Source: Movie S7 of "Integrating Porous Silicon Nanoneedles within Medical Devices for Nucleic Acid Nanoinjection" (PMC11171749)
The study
The authors make arrays of porous silicon nanoneedles (spaced 2 µm apart) and transfer them from opaque silicon wafers onto other materials, including PDMS, a clear silicone elastomer. They then study how cells and tissues interact with the transferred needles.

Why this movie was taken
A transparent backing lets cells on the needles be followed by live microscopy. Primary human dermal fibroblasts (hDFs) were cultured on nanoneedles over PDMS and imaged for 36 h. This is the fluorescence view, a single panel with cells in green on a dark background; the text available does not say which dye or protein gives the green signal, and the needles are not labelled in the frames. Companion movies show bright field and cells on flat PDMS as the control. The printed clock runs from 0 to 36 hours over 37 frames, so about one frame per hour (inferred from the frame count). Scale bar 100 µm.

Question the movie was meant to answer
How do fibroblasts behave over time on a nanoneedle surface, in terms of their shape, area, movement and division?

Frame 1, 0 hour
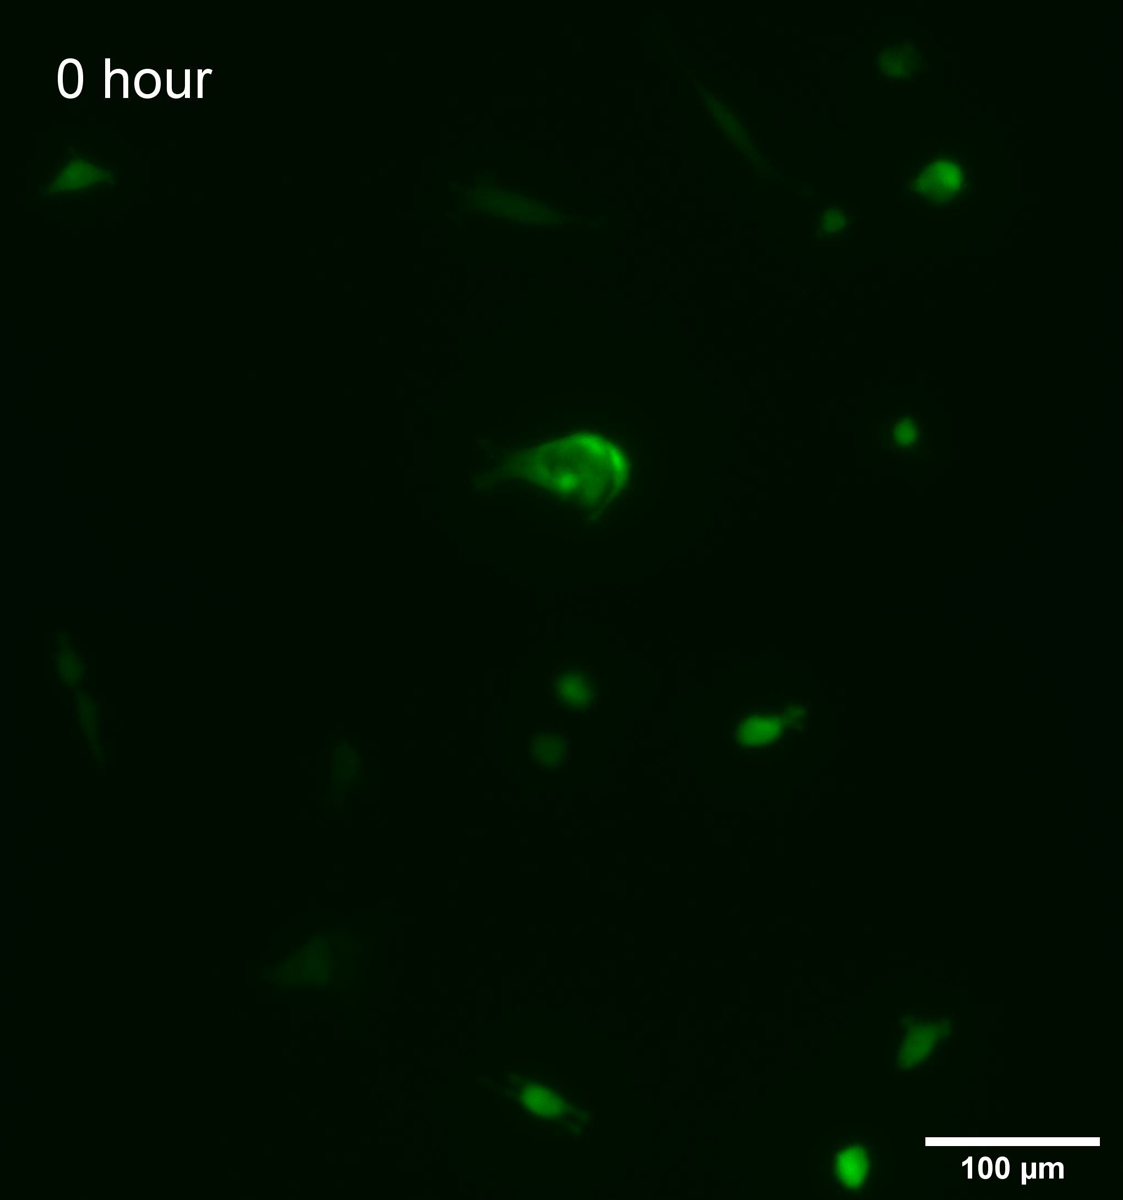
Dermal fibroblasts are anchorage-dependent connective tissue cells. On a surface, their integrins bind adsorbed matrix proteins, actin polymerisation pushes out protrusions, and myosin contracts against the adhesions, so the cell spreads, polarises and crawls. Here the surface is a bed of nanoneedles 2 µm apart, far finer than a cell, so each fibroblast probably rests on many tips at once. That could limit where adhesions form, and needles may indent the membrane or nucleus. The experiment asks whether the cells can still spread, migrate and divide.

At clock zero the population is sparse and at mixed stages of attachment. Several cells are compact and round, about 15–25 µm across, which fits recent seeding, though mitotic or dying cells would look similar. Others have put out short, branched processes from a still-rounded body, and a few dim ones are already thin spindles. The large central body resembles one polarised cell about 85 µm long, but the companion bright-field view of this field shows a knobbly clump of rounded cells, about 45 µm across, with a process reaching out. Fibroblasts still holding to one another after seeding would look like this. Bright field also shows spread cells with almost no label and fine cracks crossing the needle layer, so cells seen here are a minimum. Brightness varies widely, so dimness alone does not mean poor health.

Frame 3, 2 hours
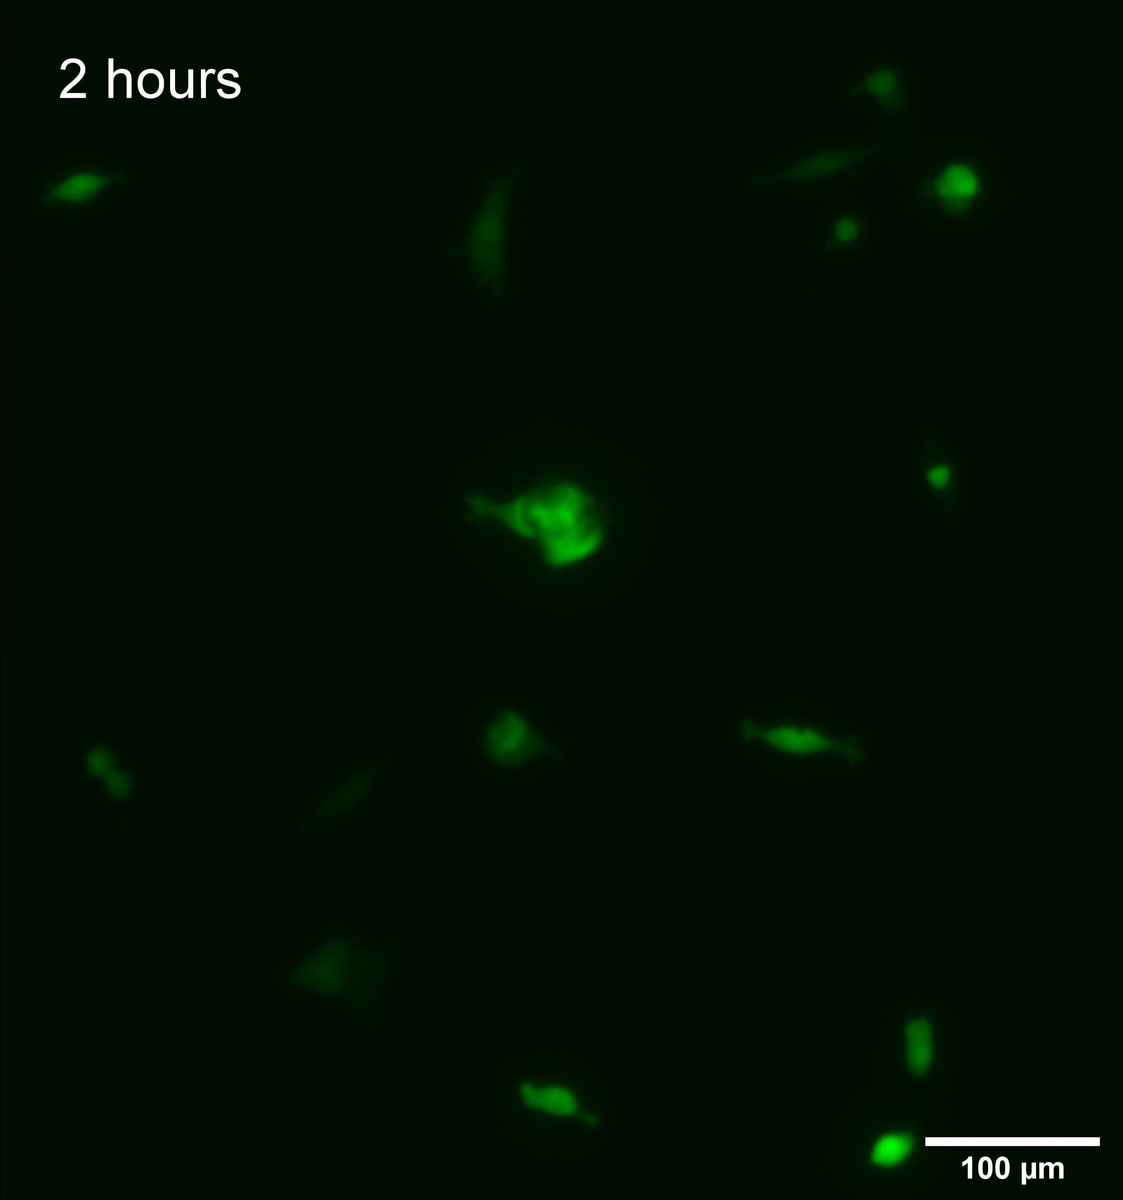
The fibroblasts are remodelling their protrusions within an hour, so the needle bed does not pin them in place, but few yet hold a stable direction. The branched cell right of and below centre adds a second process opposite its first and is a bipolar spindle about 70 µm long by 2 h, probably as actin-driven extensions anchor at both ends and tension draws the body out. Two dim spindles near the top shorten and re-extend along new axes; the right-hand one also travels roughly 55 µm, assuming I am following the same cell across hourly frames.

The large clump loses its curved edge, extends and withdraws a second process, and becomes lobed while its original process persists. Its cells are probably testing the surface in more than one direction while still pulling on each other. Two rounded cells below it draw together and overlap; in the companion bright-field view they are already joined end to end at 0 h, and fusion cannot be judged here. The end-to-end pair at left contracts into a rounded doublet, so rounding can follow retraction as well as recent seeding. No division is evident.

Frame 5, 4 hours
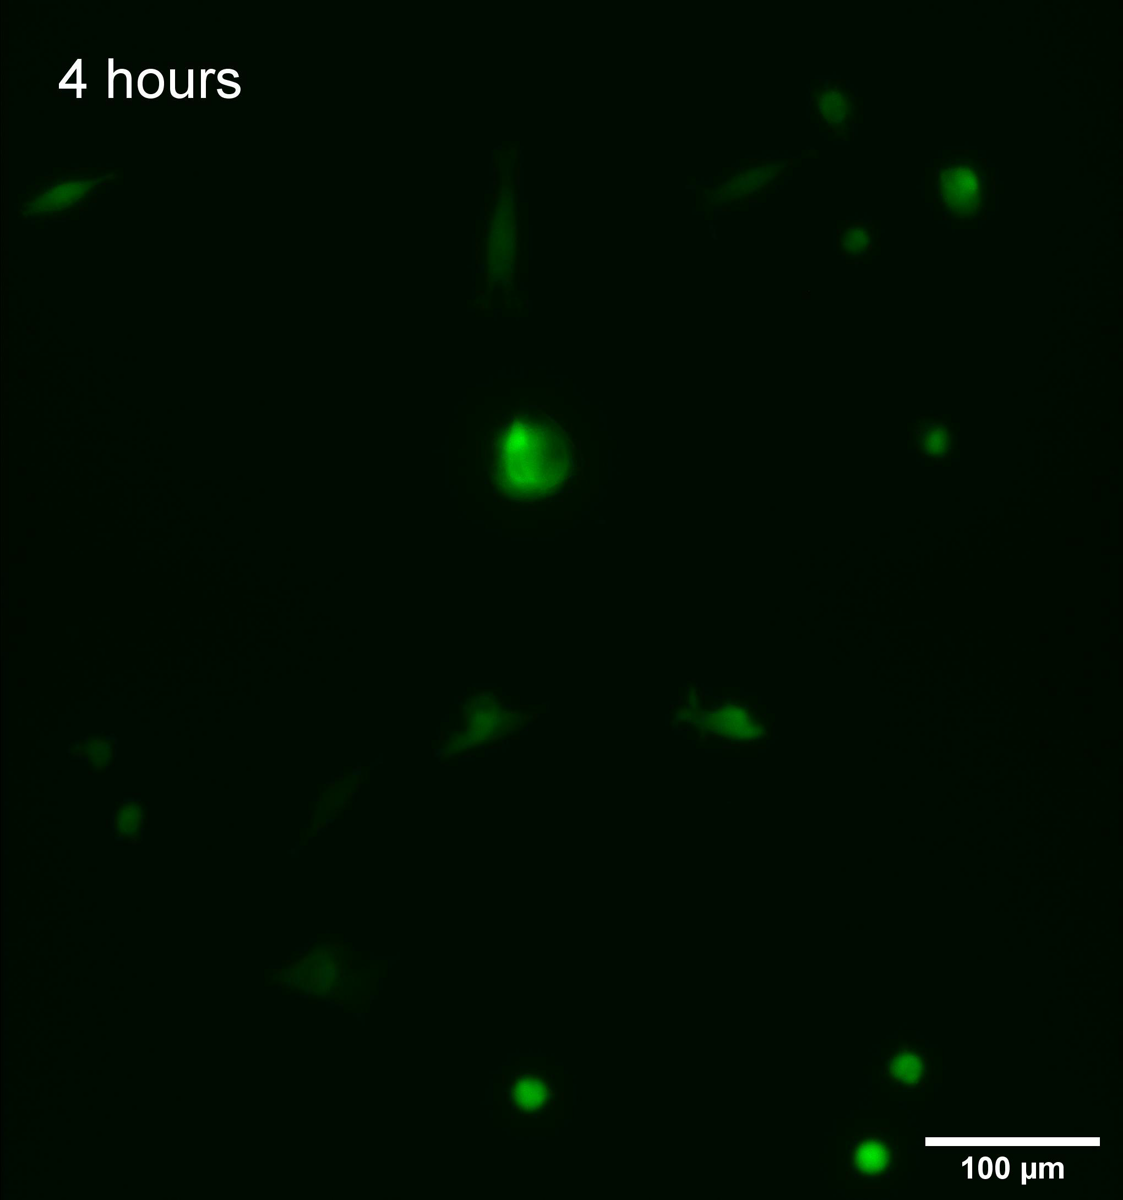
The fibroblasts cycle between gripping and letting go, so adhesion on the needles still looks reversible. The branched bipolar cell shows a crawl cycle: by 3 h it has lost one process and rounded its body behind the other, and by 4 h it has re-extended a forked process on that side and shifted about 25 µm that way. Probably one end's adhesions failed under myosin tension while the other held. The upper middle spindle instead stretches to about 90 µm, and the rounded pair below the large body re-spreads as one polarised mass.

Three elongated cells at the bottom become smooth spheres between 3 and 4 h. Mitotic rounding is possible, but three at once makes retraction or detachment likelier. The large clump rounds to about 45 µm in the same hour, and the typical body drops from elongated to nearly round, so a shared disturbance may have loosened several grips together; nothing here identifies it. The left doublet compacts, then appears as two bodies about 40 µm apart; since it began as a pair, separation is likelier than division.

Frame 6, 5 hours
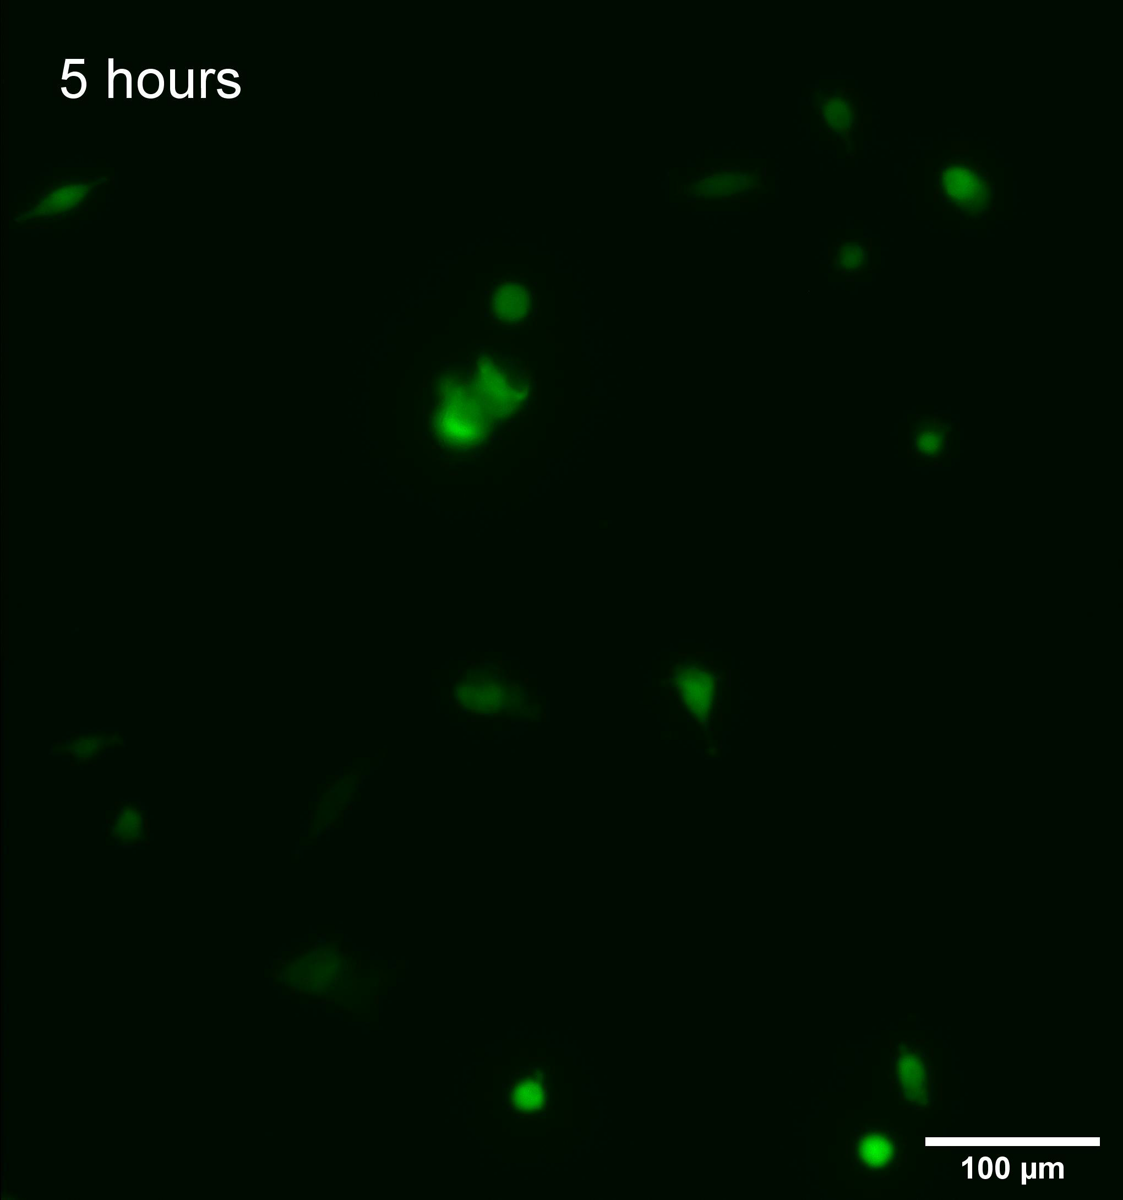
The fibroblasts keep cycling between spread and rounded states. The upper middle spindle, about 90 µm long at 4 h, is replaced by a smooth sphere about 22 µm across where its lower end lay. The spindle probably lost its upper grip and was pulled by myosin onto the remaining adhesions. Mitotic rounding is still possible, but the body's shift toward one end fits retraction better.

The opposite change is under way at the bottom: one of the three spheres re-elongates to about 35 µm and another puts out a small bud. The elongating sphere yields one cell, not two daughters, so its rounding was evidently reversible retraction, not mitosis. The branched cell swings its axis by roughly a right angle, now with a broad end and a thin tail, so its polarity remains labile.

The large body shifts about 40 µm and opens into two unequal lobes, one with a concave edge between two points. This strengthens the cluster reading; its earlier lobing argues against a new division.

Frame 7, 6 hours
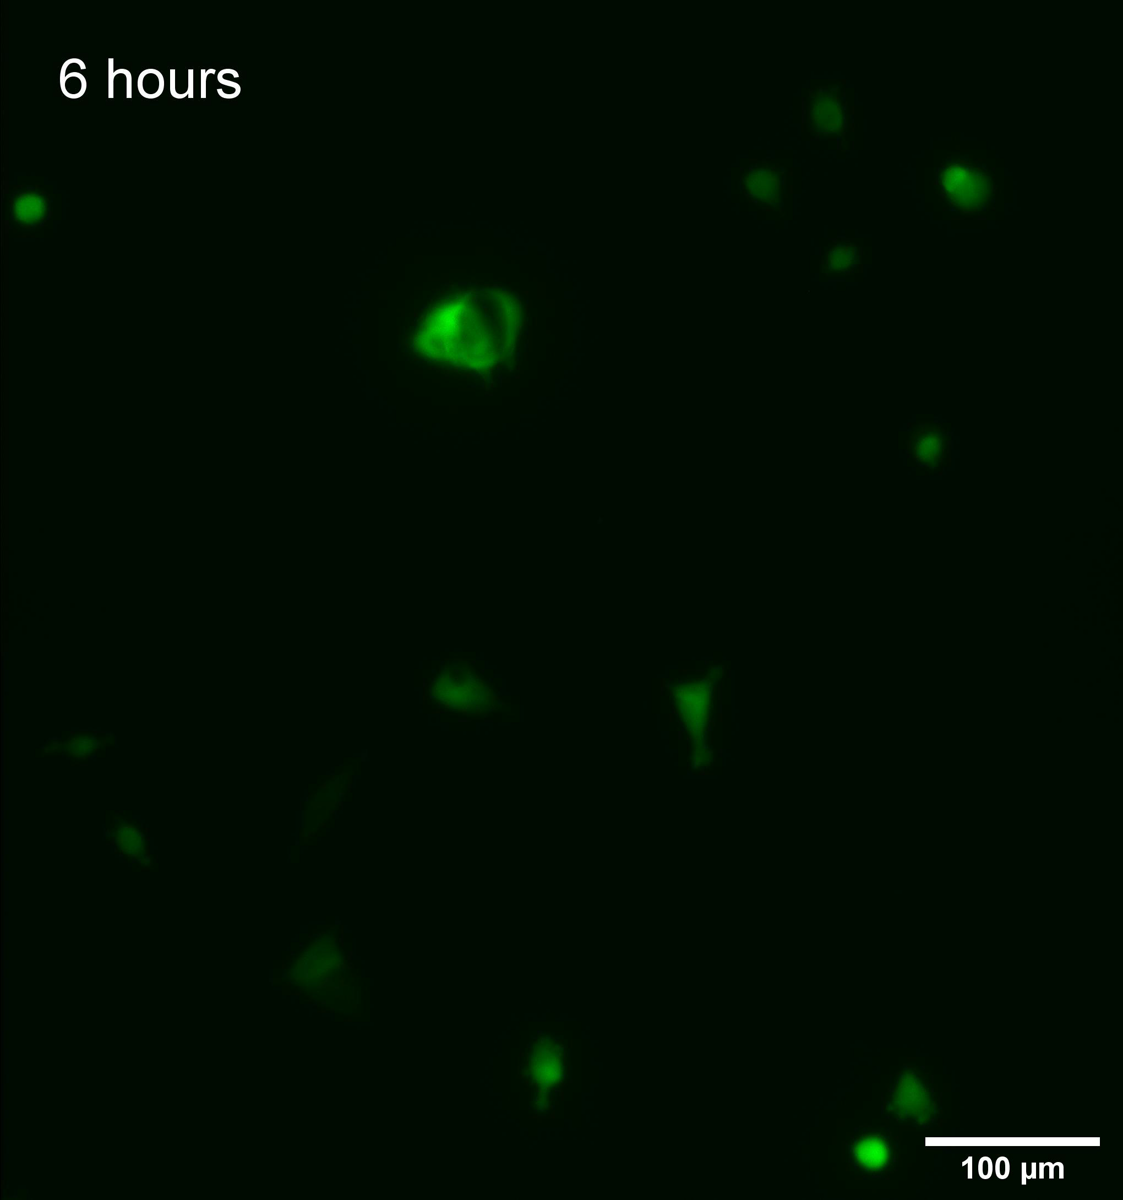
The fibroblasts are still trading grip for retraction, but the bottom group is now regaining polarity. The budded sphere there has elongated to about 40 µm, its body moving roughly 20 µm in the direction the bud pointed and leaving a stalk behind. The bud was probably an early actin-driven protrusion that gained traction. Its neighbour widens into a triangle. The third sphere stays round for at least two hours without dividing, which is long for ordinary mitosis and suggests it has not re-attached. The branched cell keeps its axis, and its thin tail becomes a flared foot, a wider contact whose strength cannot be seen.

The upper left spindle and the dim one at upper right each round up toward one end, as expected if the opposite grip fails.

The upper middle sphere is no longer separate: the large body has moved about 40 µm onto its site and flattened into bright folds around a dark gap. The body's total signal rises by about as much as the sphere carried, so the sphere probably joined it or lies beneath, although that signal also varies from hour to hour. Fusion or engulfment cannot be shown.

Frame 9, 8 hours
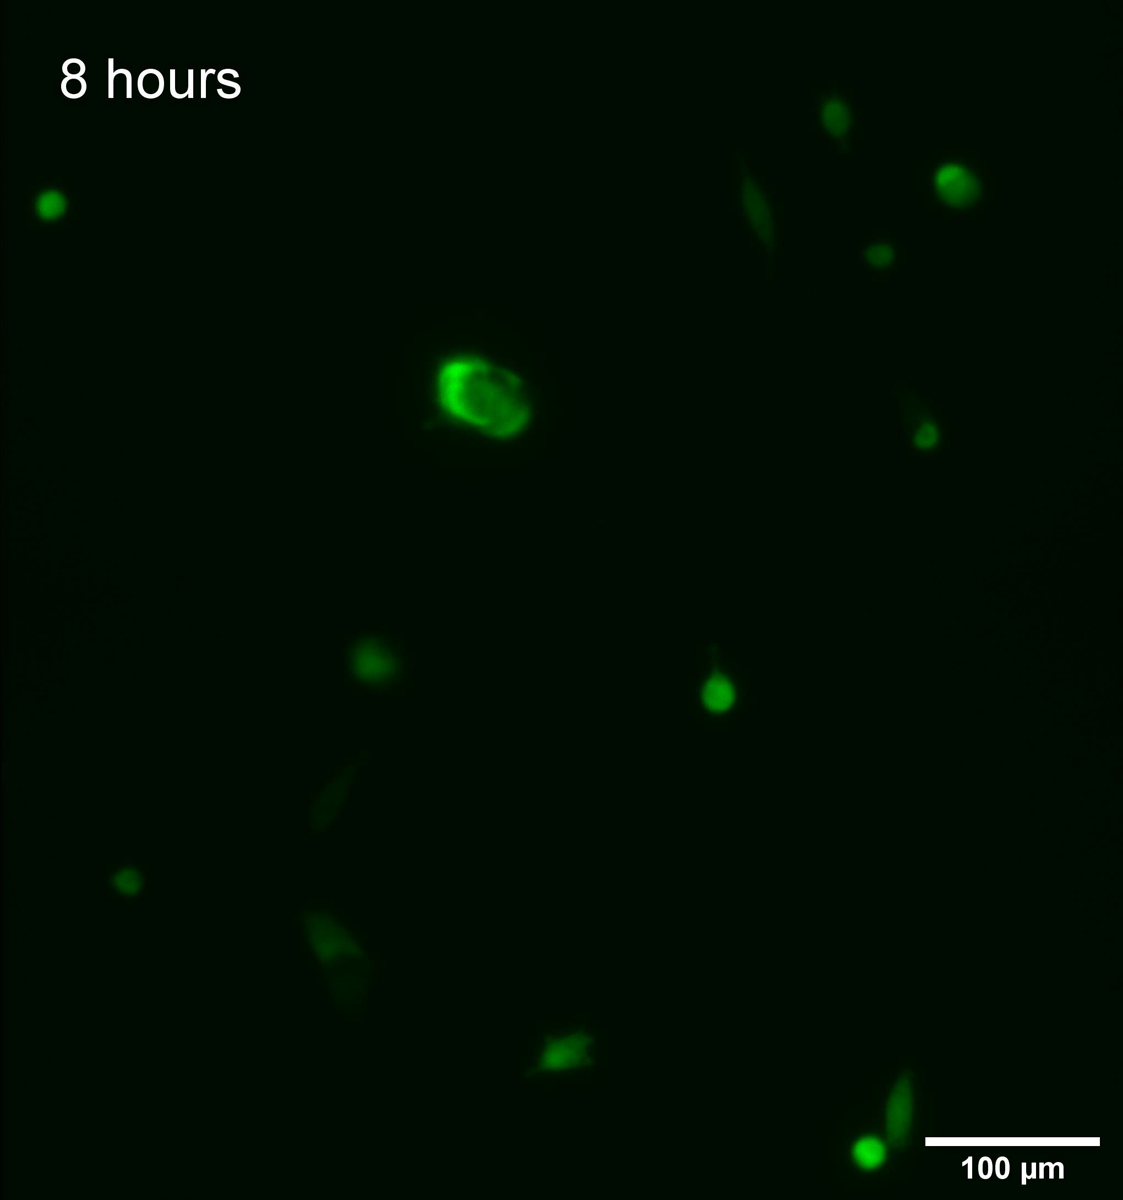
The fibroblasts are still switching between spread and rounded states, with individual cells out of step. The upper right dim cell, rounded at 6 h, sends out several processes by 7 h and is a spindle about 65 µm long by 8 h, as if competing protrusions gave way to one axis. It dims as it spreads, probably because it thins. The lower right triangle also becomes a spindle, about 45 µm long, while the sphere beside it has stayed round for at least four hours, making ordinary mitosis unlikely.

The branched cell does the reverse: its flared foot is lost and its body rounds toward the opposite end, keeping one thin thread, probably a retraction fibre. Interphase cells that partly lose adhesion leave such fibres as actomyosin rounds them up, as mitotic cells do (PMC10165398), so the thread does not mark division.

The large body extends several processes at 7 h, then compacts into an oval displaced by about 25 µm in that hour and nearly 40 µm from its 6 h position. The faint spindle at far left is missing by 8 h and may have left the field or detached. No division is evident.

